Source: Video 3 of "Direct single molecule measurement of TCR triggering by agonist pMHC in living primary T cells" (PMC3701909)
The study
The authors place live primary mouse CD4+ T cells on a glass-supported lipid membrane carrying the adhesion protein ICAM1 and peptide-loaded MHC (pMHC). They follow individual pMHC molecules, and the kinase ZAP70 in the cell, to study how the T cell receptor (TCR) is triggered.

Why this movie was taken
It is one channel of a two-colour TIRF recording of one T cell bearing the AND TCR and expressing ZAP70-EGFP, filmed from just after landing. This file, identified from its number and caption, should be the pMHC channel; ZAP70-EGFP is in Video 2. Grey signal is the agonist peptide MCC labelled with Atto647N, loaded on MHC in the membrane, not in the cell. The cell outline is not labelled. Each exposure is 500 ms, so fast-diffusing molecules blur into a hazy background while slow ones stay as sharp spots. One frame per second, 200 frames, so about 200 s if no frames were dropped. No clock or scale bar; camera pixels appear to be about 105 nm, unconfirmed for this file.

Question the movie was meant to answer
After the T cell lands, do slow-moving pMHC spots appear, when and where, and how do they move over time?

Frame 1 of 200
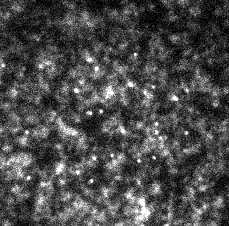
A living CD4+ T cell is meeting a synthetic antigen-presenting surface: ICAM1 in the lipid bilayer holds the cell's integrin LFA-1, while its AND TCRs sample MHC carrying the agonist peptide MCC. Each label sits on a ligand in the bilayer, so the receptor's action is read from how the ligand moves. A free pMHC diffuses fast and smears over the 500 ms exposure; one held by TCR takes on the receptor's slow motion and stays sharp. From other work, binding leads Lck to phosphorylate the TCR-associated CD3 chains, which recruit ZAP70 (PMC9718779), and actin flow later carries engaged receptors toward the contact centre (PMC2912367). The movie asks when and where this capture begins and how captured ligands then travel.

Already in this first exposure, most pMHC appears mobile, forming broad hazy patches and smeared tracks, but about twenty compact spots stand out as slow molecules. They lie scattered, mostly singly, with no central cluster. The companion ZAP70-EGFP recording shows that the cell is already spread over much of the field, so its receptors are engaging ligands independently across a wide contact rather than at a first small touchdown. That the spots are TCR-bound is probable: most lie beneath this footprint, and ZAP70-EGFP tends to be brighter at them than beside them. A ligand stuck at a bilayer defect would look the same here, and one spot at the far left edge lies outside the cell.

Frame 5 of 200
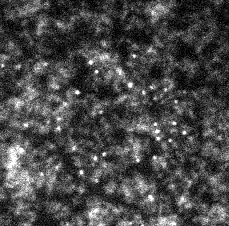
The cell is probably holding individual pMHC molecules for seconds at a time. More than half of the sharp spots can be followed through every exposure, while the haze of free ligand redraws itself completely each second. That rules out chance blur and fits ligand tethered to TCR, since a free molecule would have left within one exposure.

The population also turns over. Two spots, one left of centre and one at lower left, vanish after the second exposure, from unbinding or bleaching. A new one appears beside a close pair and stays, probably a fresh capture.

Inward movement has probably begun already. Each persistent spot shifts by less than its own width, but 16 of the 18 that can be followed under the cell end nearer the middle, the upper ones moving down and a lower-left one rightward. Single steps are too small to trust, yet random wandering would not favour one direction this strongly. Centripetal actin flow acting on bound TCRs would do this, though the cell's left margin is also drawing in and could contribute. The spot at the far left edge, outside the cell, does not move, so stage drift is not the cause. No central cluster has formed.

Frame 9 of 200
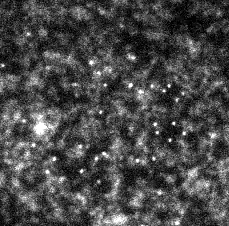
The cell is probably still adding ligands one at a time and keeping most of those it holds. About twenty slow pMHC stay traceable over these four seconds, including nearly all of the right-hand group. A new slow pMHC joins one in the upper right at frame 6, and another appears above and left of the middle at frame 7. Both last to frame 9, as expected if free ligand is being captured by TCR. Losses continue too: the lowest of a close trio disappears at frame 6, through unbinding or bleaching.

Inward motion continues but is weak: 20 of 25 followed ligands end closer to the middle, typically by a tenth of a spot width, so most appear to jiggle in place over so short a time. Captured receptors may be hemmed in by the cortical actin meshwork, or slip against a flow that is just organising. In the companion ZAP70-EGFP recording the cell's left margin withdraws sharply in these seconds, so a slow pMHC that lay under the left edge is now left outside the visible cell. The ligands remain well separated, with no central cluster.

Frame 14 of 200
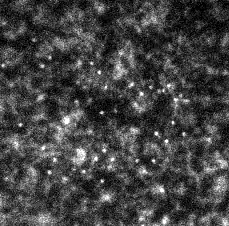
The cell probably keeps most of the pMHC it has captured and continues to carry them slowly inward. About twenty slow pMHC persist, including most of the right-hand group, and 19 of 23 followed under the cell end nearer the middle. The lowest traceable one shifts toward the middle almost every second, a neighbour at lower left creeps the same way, and one at lower right approaches from the opposite side. Convergence from both sides fits bound TCRs coupled to centripetal actin flow rather than stage drift. The typical step is small, about a fifth of a spot width over five seconds, so single paths still look like jitter. At the left, a pMHC that drifts away from the middle lies outside the withdrawn cell margin, so it says nothing against flow beneath the cell.

Turnover continues. The upper member of a close pair on the right is lost at about frame 10. At lower left, a second pMHC sits beside a persistent one from frame 11 but is gone by frame 14, a short dwell ended by unbinding or bleaching. The far-left-edge spot stays fixed outside the cell, strengthening the defect reading. Ligands remain dispersed, without a central cluster.

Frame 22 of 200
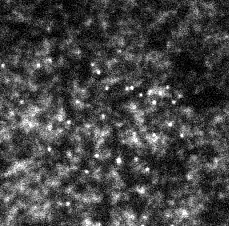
The T cell is now probably carrying nearly all its bound TCRs inward. Of 24 slow pMHC followed beneath it, 22 end nearer the middle, typically by half a spot width in eight seconds: a lower-left pMHC creeps right, two at the right edge go left, and one near the middle moves down. A tight upper pair slowly separates while drifting down, so its members are not locked together. One low-middle pMHC barely moves. Receptors slipping against one converging actin flow would give this shared direction with unequal speeds.

At far left, one slow pMHC travels steadily upward, covering roughly six spot widths. It lies outside the visible ZAP70-EGFP footprint, whose left margin has drawn back past it, so it is unlikely to be riding flow beneath the cell. It may be held by a thin retraction fibre, or be slowed by something other than TCR.

Turnover shows most in the lower half. Two lower-left ligands are gone by about frame 17, and others below and right of the middle are also lost, by unbinding or bleaching. A probable new capture appears low on the left at about frame 17 and persists. No central cluster has formed.

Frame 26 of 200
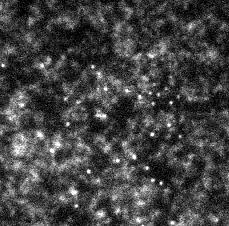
The cell now probably draws its bound TCRs inward around the whole contact: 22 of 23 slow pMHC followed beneath it end closer to the middle. Those at the top creep down, those on the right go left, and two at lower left go right, the outermost almost every second. Two low ones on the right edge upward. Opposing directions, with the far-left-edge spot still fixed outside the cell, exclude stage drift and fit coupling to centripetal actin flow. Net shifts are under one spot width in four seconds, slow enough for receptors that slip against the flow. One left-of-centre pMHC makes no clear radial progress. The far-left traveller has stalled, but it remains outside the visible cell margin and does not report on flow under the cell.

Capture probably continues too. A slow pMHC appears low on the right at frame 25 and holds into frame 26, when a second appears beside it. One below left of the middle is lost by frame 24. A tight upper pair becomes a single spot by frame 26; pixel clipping at frames 23–25 hides whether its partner unbound, bleached or moved. No cluster has formed.

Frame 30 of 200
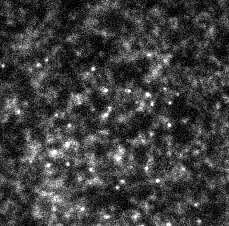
The cell is probably still exchanging ligands quickly while drawing those it keeps slowly toward the middle. At lower left, a pMHC resolves as a sharp spot at frame 28 and creeps right each second. If it is a fresh capture, its TCR may have coupled to actin flow almost at once. Two longer-held neighbours also move right, and the upper pMHC keeps drifting down. One in the upper-right group goes left, but others there barely move, so coupling still differs between receptors.

Dwell times vary as well. Of the recently captured lower-right pair, one is gone by frame 27, while its partner lasts and steps left by frame 30. Several others disappear, including one right of the upper middle by frame 29, through unbinding or bleaching. At upper left, two neighbours remain visible from frame 27 onward. Two close spots seen low in the middle at frame 30 are too recent to call captures. The far-left-edge spot stays fixed, and no central cluster has formed.

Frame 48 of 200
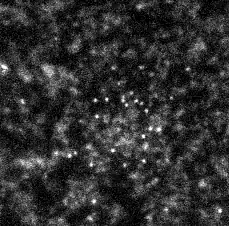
The cell is pulling its bound TCRs inward, and the accumulated movement is now easy to see: 17 of 18 slow pMHC followed away from the middle move toward it, at about 45 nm per second if pixels are 105 nm. The long-held right-hand pMHC has moved two to three spot widths left and slightly down, a two-member group in the upper right moves down and left, and the upper one creeps down until frame 45. Two low ones edge upward. Convergence from all sides, with the far-left-edge spot fixed, fits coupling to centripetal actin flow. It is slower than the mean flow of 88 nm per second measured in Jurkat synapses (PMC2912367), as expected if the linkage slips. The contact also shrinks slightly in the companion ZAP70-EGFP recording, which could add to the motion.

By frame 48 most slow ligands lie in a loose arc above and right of the middle, with a few below. Turnover helps shape this: several outer right-hand ligands vanish by frame 36. Haze persists in the middle, so free pMHC still enters there. The ligands remain resolvable singly, without a dense central cluster.

The far-left traveller, if it is one molecule, moves inward, reverses, then moves upward. It stays at or beyond the cell's left margin, which briefly re-advances over it at about frames 38–42, so its path may follow that moving edge. One of the two close low spots of frame 30 probably persists to frame 39, suggesting a real capture.

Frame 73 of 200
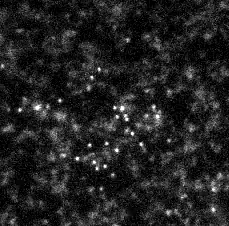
The cell is probably keeping some pMHC bound for the whole 25 s while drawing those TCRs inward. In other work, MCC stays on the AND TCR for a mean of about 44 s once bleaching is allowed for (PMC9718779), so such dwells are expected. Sixteen of 17 followed ligands away from the middle move toward it: the upper group sinks about two spot widths, a lower-left ligand creeps right about three, and a low one rises. A slow right-hand pMHC seen from about frame 61 travels left. The far-left-edge spot stays fixed, so stage drift cannot explain this convergence. The companion ZAP70-EGFP recording shows the contact retracting by about 14%, so shrinkage of the cell as well as actin flow may carry receptors in. A ligand just below the middle barely moves, as expected if it is already where the motion converges.

Capture continues below and left of the middle, where a new slow pMHC appears by frame 56 and more by frames 65–69, turning the earlier arc into a loose ring. Losses continue too: two left-of-centre ligands disappear by frames 56 and 61, through unbinding or bleaching. The haze has by now fallen to about half its starting level, so part of the free ligand is probably bleached. Neighbours in the upper group stay distinct, so bound receptors approach one another without yet forming a dense cluster.

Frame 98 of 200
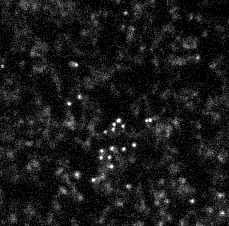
The cell is probably compacting its bound TCRs: all 11 ligands followed away from the middle move toward it, while most outlying ones are lost. The upper group sinks more than two spot widths, holding its three-cornered arrangement from about frame 77, and a right-hand pair moves left together, as if neighbouring receptors share the same actin flow. A dimmer ligand beside the upper group sinks alongside it throughout. One low pMHC stays nearly still until about frame 90 and then moves up by about two spot widths by frame 98, if haze crossing it at frame 91 has not hidden an exchange. A lower one rises steadily until about frame 94, and a separate probable capture appears just above it at frame 91 and also moves in. The ligand just below the middle and another to its right hardly move; with others approaching from above and below, this favours a convergence point there.

The contact itself retracts by nearly a third in the companion ZAP70-EGFP recording, so withdrawal of the margin probably helps both to drive the gathering and to clear outer ligands. ZAP70-EGFP now concentrates around the convergence point, as expected if engaged receptors are collecting there. Exchange continues: two ligands below and left of the middle vanish by about frame 77, through unbinding or bleaching. By frame 98 most slow pMHC form two close sets, one above and one below the middle, still singly resolved.

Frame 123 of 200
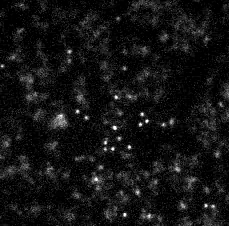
The T cell is probably still pulling the pMHC it holds toward the middle, but most labelled members of the group above it disappear. The group keeps sinking together until two of its ligands are lost within about two seconds, at frames 106–108, leaving a single bright spot there. They unbound or bleached, and two molecules may overlap in the spot that remains. The loss need not mean that receptors disperse: in the companion ZAP70-EGFP recording the central accumulation strengthens slightly through this interval. The free-ligand haze is down to roughly a quarter of its starting level while single spots keep their brightness, so many ligands are probably bleached and a TCR that rebinds may do so invisibly.

The remaining upper ligand sinks quickly at first, then slows as it nears the middle. A probable new capture far out on the right, seen from about frame 102, travels inward about three spot widths by frame 123, as does a low one coming up. In the lower set, two ligands below the middle barely move from frame 106 while their right-hand neighbour closes in slowly. Receptors coupled to converging actin flow would behave this way, and since the contact area is now steady, shrinkage of the cell is not needed to explain it. Two right-hand ligands overlap around frame 119, but three separate ones are visible there at frame 123, so closeness alone does not lock them together.

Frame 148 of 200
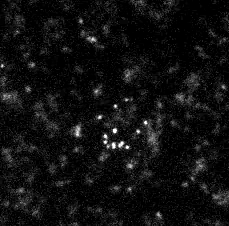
The cell is probably now gathering bound TCRs faster than their labelled ligands are lost. By frame 148 about eight slow pMHC crowd into an arc only some five spot widths across, just below the middle, with a bright one hovering above it. This is the tightest grouping so far: several touch or overlap. The labelled ligands do not form one dense cluster, but the companion ZAP70-EGFP recording shows a dense bright patch at this same place, so most engaged receptors there probably carry no visible ligand.

Transport contributes. One ligand from the left travels about five spot widths rightward, the upper one sinks about two, and a higher one descends similarly until about frame 144, then is no longer sharp. The contact area holds nearly steady meanwhile, so this convergence reflects flow beneath the cell rather than its shrinkage. The bright ligand and the arc's right end barely move, which supports flow converging there. Two right-hand ligands, however, stall from about frame 140 outside the arc, so coupling or flow is still uneven.

The bright spot looks larger from frame 131, perhaps two unresolved ligands. Exchange continues: two ligands lower left of the arc at frame 144 have left those positions by frame 148, through loss or rapid inward movement.

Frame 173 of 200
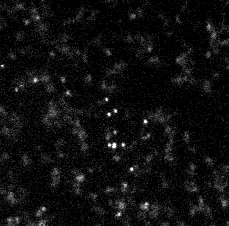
The labelled ligands in the cell's inner group now thin out faster than new ones arrive, but the gathered receptors probably stay. The arc still holds about six pMHC at frame 161, and by frame 173 only four or so remain, including a persistent close pair near its centre. Over the same seconds the central ZAP70-EGFP accumulation in the companion recording does not weaken. Since the haze of free pMHC has dropped to about a fifth of its starting level while single spots are as bright as ever, bleaching without visible replacement is a likely cause; unbinding surely contributes but cannot be separated here. The large bright ligand above the arc, about twice as bright as the usual spot, shrinks and dims after frame 160 to about the brightness of one, as expected if it was two unresolved molecules and one was lost.

Transport continues in the survivors. The upper pMHC sinks about one and a half spot widths, and the arc's right end creeps left by nearly one. The arc's centre stays put, as does a ligand stalled to the right, so motion remains uneven. A probable capture above the group, seen from about frame 162, persists and descends slightly, whereas another right of the arc holds only from about frame 160 to 166. Labelled pMHC form no dense central cluster.

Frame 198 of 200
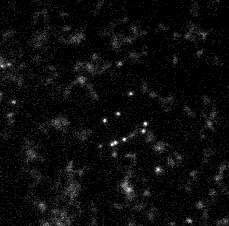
The cell probably keeps a core of bound TCRs at the convergence point, of which only a few ligands are still visible. The inner group falls from about four pMHC to three by frame 181, then holds near three. Two stay almost in place throughout. The third sits close below them and overlaps them by frame 190. At frame 193 it disappears just as a sharp spot appears to their right, where a hazy free ligand had been passing one second earlier, and that spot then stays still. Loss of one ligand and capture of another explains this better than a sudden jump by a molecule that had hardly moved.

Inward motion is now weak, as expected so near the point where flow ends. An upper ligand sinks about one to two spot widths from frame 177 and is lost by about frame 192; its neighbour descends less, and the stalled right-hand one barely moves. The slow spot beside the latter at frame 198 is too recent to call a capture.

The far-left-edge spot persists unmoved and undimmed outside the cell; it may carry several dyes, so it says little about bleaching. After nearly 200 s the visible slow ligands are fewer and more central than at landing and form no dense cluster. In the companion recording ZAP70-EGFP still forms a dense patch around them, so the core is probably occupied by engaged receptors whose ligands are mostly dark.

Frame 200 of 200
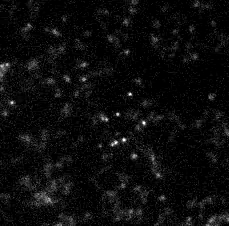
The cell probably keeps its core of bound TCRs to the end, while briefer contacts come and go around it. The three inner pMHC hold their places, and three further slow ligands above and to the right also persist, each shifting by less than a spot width. The spot beside the stalled right-hand ligand stays put for one more exposure and is gone by frame 200. That fits a short binding event, though bleaching could also end it. A left-hand ligand dims and blurs at frame 199, then appears beside a hazy signal, so it may be loosening, being replaced or merely overlapped by free pMHC.

Across the recording, slow pMHC are present from the first exposure, appear and vanish throughout, and drift inward from nearly all sides. Some labelled free ligand still diffuses around the core, but the haze is down to about a sixth of its starting level while single spots are as bright as before, so bleaching, not the cell, probably sets much of the late decline. TCR binding remains the likely cause of the slowing: long-lived spots are found almost only under the cell, and ZAP70-EGFP in the companion recording is dense around the final core.

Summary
The T cell probably holds agonist pMHC through its TCRs and draws those complexes toward one point in the contact from the first seconds. Binding slows a ligand enough to stay sharp in a 500 ms exposure, whereas free pMHC blurs. About twenty slow ligands are already scattered across a widely spread cell in the first exposure, and many last for seconds to tens of seconds. Over the first 30 s, 31 of 32 followed ligands under the cell move inward, and nearly all continue to do so until they slow near the convergence point. The speed is roughly 15–45 nm per second (if pixels are 105 nm). The contact shrinks to about half its area by 98 s, which may help, but convergence continues afterwards at steady area, which favours actin flow. Labelled ligands are most tightly grouped near 148 s, about eight in a small arc, and only three remain at the end. The haze of free ligand falls to about a sixth while single spots keep their brightness, so bleaching probably accounts for much of this decline. In the companion ZAP70-EGFP recording a dense central patch forms between about 98 and 148 s and persists, so the gathering of receptors does not reverse.

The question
The movie largely answers it. Slow pMHC are present in frame 1, so their first appearance was missed. New ones appear later, for example at frames 6–7, 56 and 91, and persist. Visible captures become rarer as labelled free ligand bleaches. They begin scattered (frames 1 and 22), become more central by frame 48, and are most tightly grouped at frame 148, with a small core at frame 200. They drift inward from all sides at unequal speeds, while a fixed spot outside the cell argues against stage drift. TCR binding is strongly supported rather than proved: 93 of 101 long-lived slow ligands lie under the cell, which covers half of the field or less, and ZAP70-EGFP is brighter at them than beside them. Actin and a non-binding ligand were not imaged here.

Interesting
1. Inward transport starts at once and ends at one place: ligands near the convergence point stay nearly still while others approach. Actin flow also slows toward the centre of Jurkat synapses (PMC2912367), so flow may simply end there. I am fairly confident of the pattern, less of its cause, since the cell also retracts. Image actin alongside pMHC, and repeat with actin frozen.

2. The visible core dwindles while the ZAP70 patch around it stays. Bleached ligands may remain bound, or receptors may stay engaged after their ligand leaves. In other work MCC stays on the AND TCR for a mean of about 44 s after bleaching correction (PMC9718779), so both unbinding and bleaching matter on this timescale. Confidence in a large bleaching part is high. Vary illumination intervals to separate the two.

3. A slow pMHC left behind as the cell's left margin withdrew moves about six spot widths sideways outside the visible cell. It may ride a thin retraction fibre, or be slowed without TCR, so slowness alone does not prove binding. Confidence is moderate, since identity over its whole path is uncertain. Label the plasma membrane and repeat with a null peptide.

